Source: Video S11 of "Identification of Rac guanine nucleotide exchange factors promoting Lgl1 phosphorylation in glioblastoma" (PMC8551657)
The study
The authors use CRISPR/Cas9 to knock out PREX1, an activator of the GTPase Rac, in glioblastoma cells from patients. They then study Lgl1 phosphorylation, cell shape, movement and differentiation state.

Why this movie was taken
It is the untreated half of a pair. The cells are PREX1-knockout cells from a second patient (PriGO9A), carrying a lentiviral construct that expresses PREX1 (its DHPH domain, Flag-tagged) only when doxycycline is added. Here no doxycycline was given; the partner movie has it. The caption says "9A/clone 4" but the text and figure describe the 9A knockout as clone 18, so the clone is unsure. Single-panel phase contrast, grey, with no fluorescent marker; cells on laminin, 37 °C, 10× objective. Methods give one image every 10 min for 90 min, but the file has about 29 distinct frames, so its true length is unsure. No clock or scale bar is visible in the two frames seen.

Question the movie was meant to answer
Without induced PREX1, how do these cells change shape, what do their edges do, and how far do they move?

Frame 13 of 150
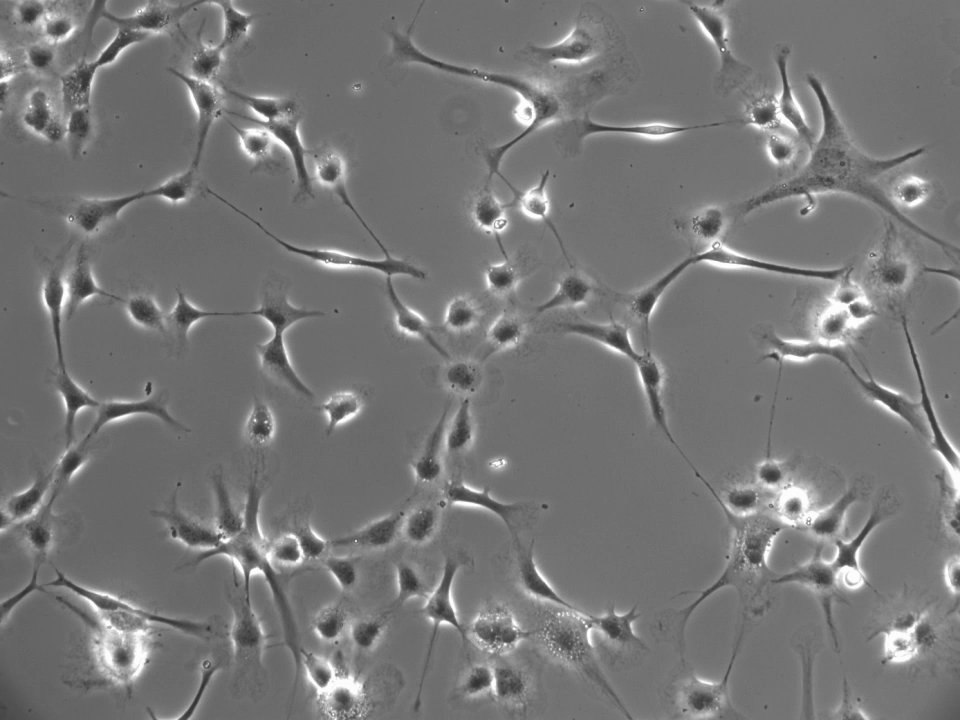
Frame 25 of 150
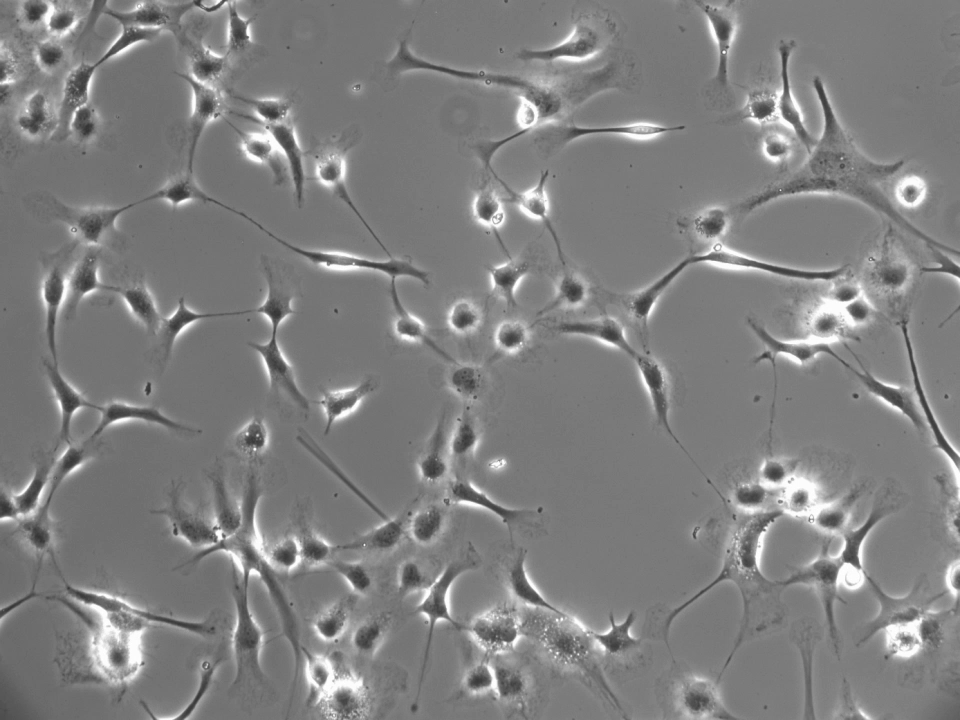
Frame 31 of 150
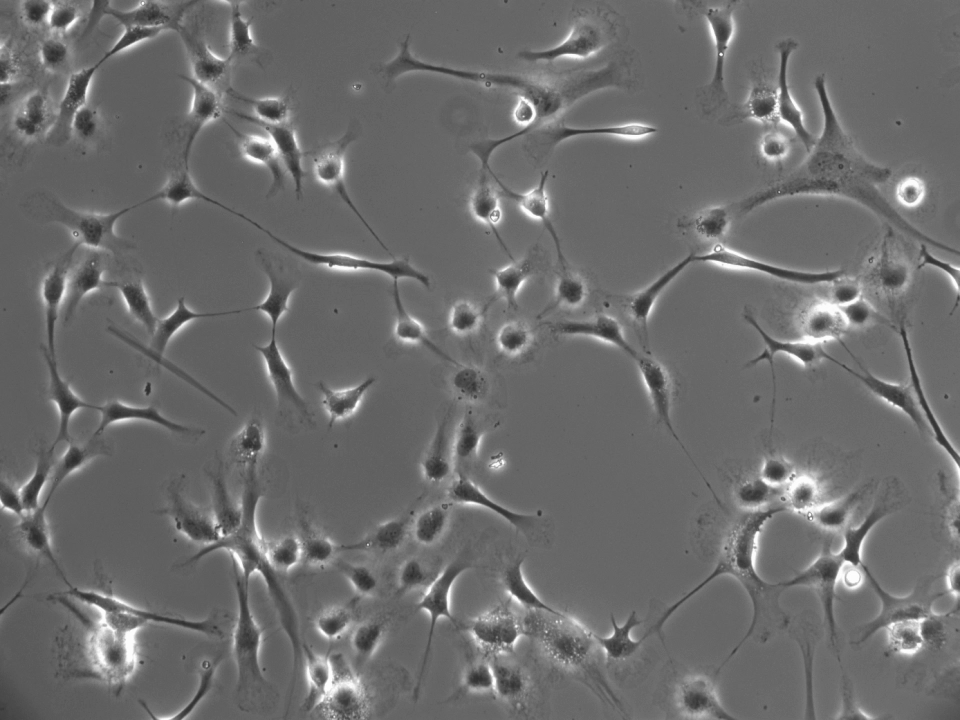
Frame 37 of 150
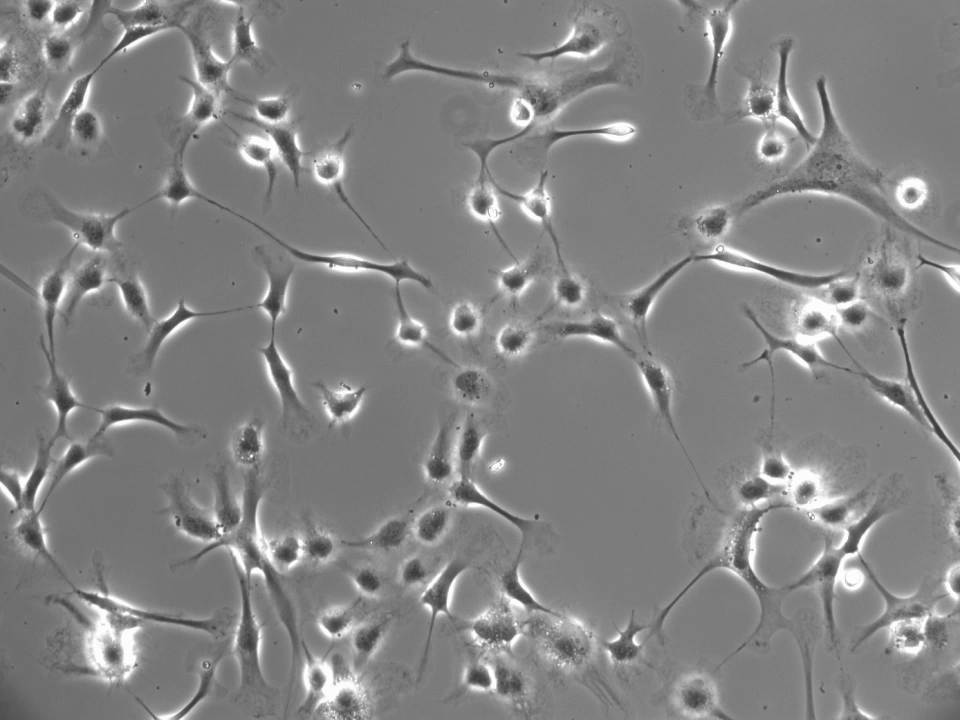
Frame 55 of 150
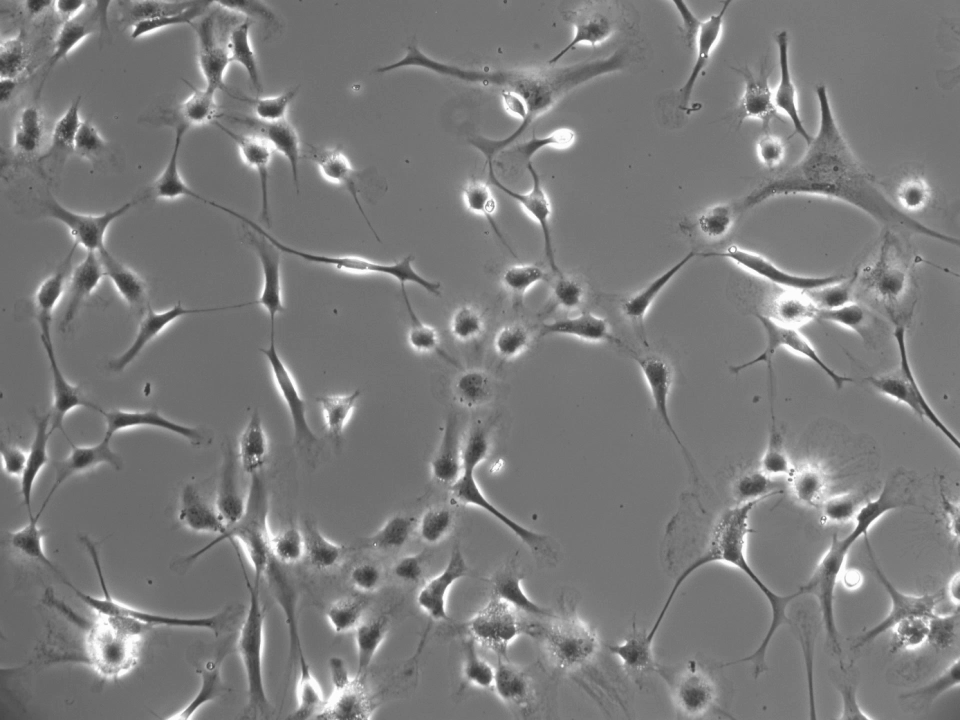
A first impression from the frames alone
New arms may form when a broad fan collapses, rather than by a tip growing out. Seen: the small dark cell below the skirted cell opens a textured lamella into the empty space beside the granular cell (about 103-132). By 139-145 that region has become a long, narrow process pointing the same way. The granular cell's flank does something similar: lamella (37-70), rounded lobe (97-107), regrown fan (115-120), then a pointed arm (133-145). Inference: without induced PREX1, a cell may still start Rac-type sheets but fail to stabilise them, so the sheet condenses along its best-adhered line and leaves an arm. The elongated, branched look would then record failed lamellae, not an absence of lamellae. Two examples only, and ordinary sheet retraction beside an unrelated process is possible.

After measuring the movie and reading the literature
New arms follow advancing fans, not collapsed ones
In these brain-tumour cells most new arms that we could trace began as a broad flat fan that moved outward while the part behind it narrowed, and this happened with or without PREX1.

What is missing first: no blinded or pre-sampled rate comparison was made, and no actin or adhesion signal was available (the Lifeact knockout movie has only three images). The causal part is therefore untested.

The reader proposed that, without PREX1, arms form when a fan collapses rather than by growth at a tip. The order fan-then-arm is real. In this movie it is seen in 12 of 12 arms that I could trace, including both named cells. The arms were picked by eye, so this favours fan-led examples. The word collapse is wrong for the small dark cell: the fan front moved from 25 px at f91 to 87 px at f145, and a fan still sits at its tip. On another axis it fell once, from 61 to 50 px at f133. Its stalk lies on ground reached earlier by the sheet, though that mask includes halo and overstates the late values.

The granular cell is mixed. Its flank sheet divides into lobes; the middle lobe moves out from 39 to 85 px, then wavers (74, 86, 83), narrows, and ends as a bare point. This end state fits fan loss. The lower lobe fails and leaves no arm, and the supposed regrown fan is a different sheet. Across the movie 3 of 12 arms ended bare, 3 of 12 kept a fan and 6 of 12 could not be judged.

The PREX1-specific reading is not supported. Fan-first arms occur in 10 of 11 doxycycline arms, 4 of 4 parental arms and 3 of 4 knockout clone arms. One doxycycline arm was narrow when first seen and one knockout arm was unclear. Clear bare ends occurred in 4 of 11 doxycycline arms and in a parental arm, so this end state is not confined to PREX1 loss. One measured doxycycline fan advanced from 31 to 85 px and then fell to 64 px.

The best account is fan-led elongation with narrowing behind the front, followed in some arms by loss of the fan, in every genotype examined. Front advance was net outward in 7 of 7 measured arms, with the reversals above. Tension, adhesion and Rac as causes are inference.

The paper reports that lamellipodia in these movies retract without productive movement and that 9A knockout cells look unchanged; Figs 4, 5, 7 and 8 do not score process birth. The nearest opened paper, PMC8714070, already treats lamellipodia as branch precursors in neurons. What remains is a minor new setting for a known behaviour.

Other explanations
1. Failed sheet condenses into an arm because PREX1 is missing. For: M2, M7 and M11 end bare (3 of 12); the paper says lamellipodia in S11/S12 retract. Against: doxycycline arms do it too, clearly bare at the end in 4 of 11 (D3, D5, D6, D11), and parental P4 ends bare with P2 losing its fan to a spiky tip before regaining it; the granular cell's lower lobe failed without leaving an arm. About 5% as a PREX1-specific mechanism. About 20% that loss of a sheet adds to narrowing of some arms in every genotype; this can occur together with the best explanation.

2. Narrow-tip outgrowth with fans added later. For: D10 narrow when first seen; brief thin precursors could fall between images; short spikes exist. Against: 29 of 31 traced arms fan-led, with biased selection. About 10% as the main route for all long arms; about 3% for the two named cells.

3. Unrelated process over an old fan. Against: shaft and fan are continuous in M1 and M2 in successive images. About 3%. In M4 a neighbouring strand does overlap, so that case is weaker.

4. Artefact of drift or repeated frames. Against: checks. About 1%.

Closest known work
PMC8714070 (opened, passages) is the nearest. Same: sheet-like lamellipodia are a recognised precursor of new branches, distinguished from filopodia, with high collapse risk (10-min imaging). Differs: mouse hippocampal neurons; branches on existing neurites; no PREX1. Left as new: only that the same kind of precursor is seen for long arms in PriGO9A glioblastoma cells with or without PREX1.

PMC8551657 (source, opened): retracting small lamellipodia reported; no link to arms.

PMC5741660 (opened, passages): growth-cone-like actin sheets move along neurites; blebbistatin turns growth cones into pointed bundles. Differs: neurons, existing neurites.

PMC5352422 (not opened; title and opening only): PREX1 in glioblastoma invasion.

PMC3817791 (not opened; opening only): Rac-deficient fibroblasts lack lamellipodia until Rac is restored.

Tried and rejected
- Phase-dark reach and cross-axis width: spoiled by halo and neighbours; not used.
- Front of the third cell: noisy, and at the end of its strip at f145; parental front reaches the strip end (94 px) at f73-79, so its endpoint is a minimum. The fan sequences were rechecked by eye.
- First version said about 11 arms from coarse sampling; replaced by the listed counts.
- D2 was first called an arm; it stays a broad sheet and was removed.
- Blinded rate comparison and survival of fans: not run.
- Lifeact knockout movie: 3 distinct images, no test.
- Speeds in µm/min: interval and scale not secure.

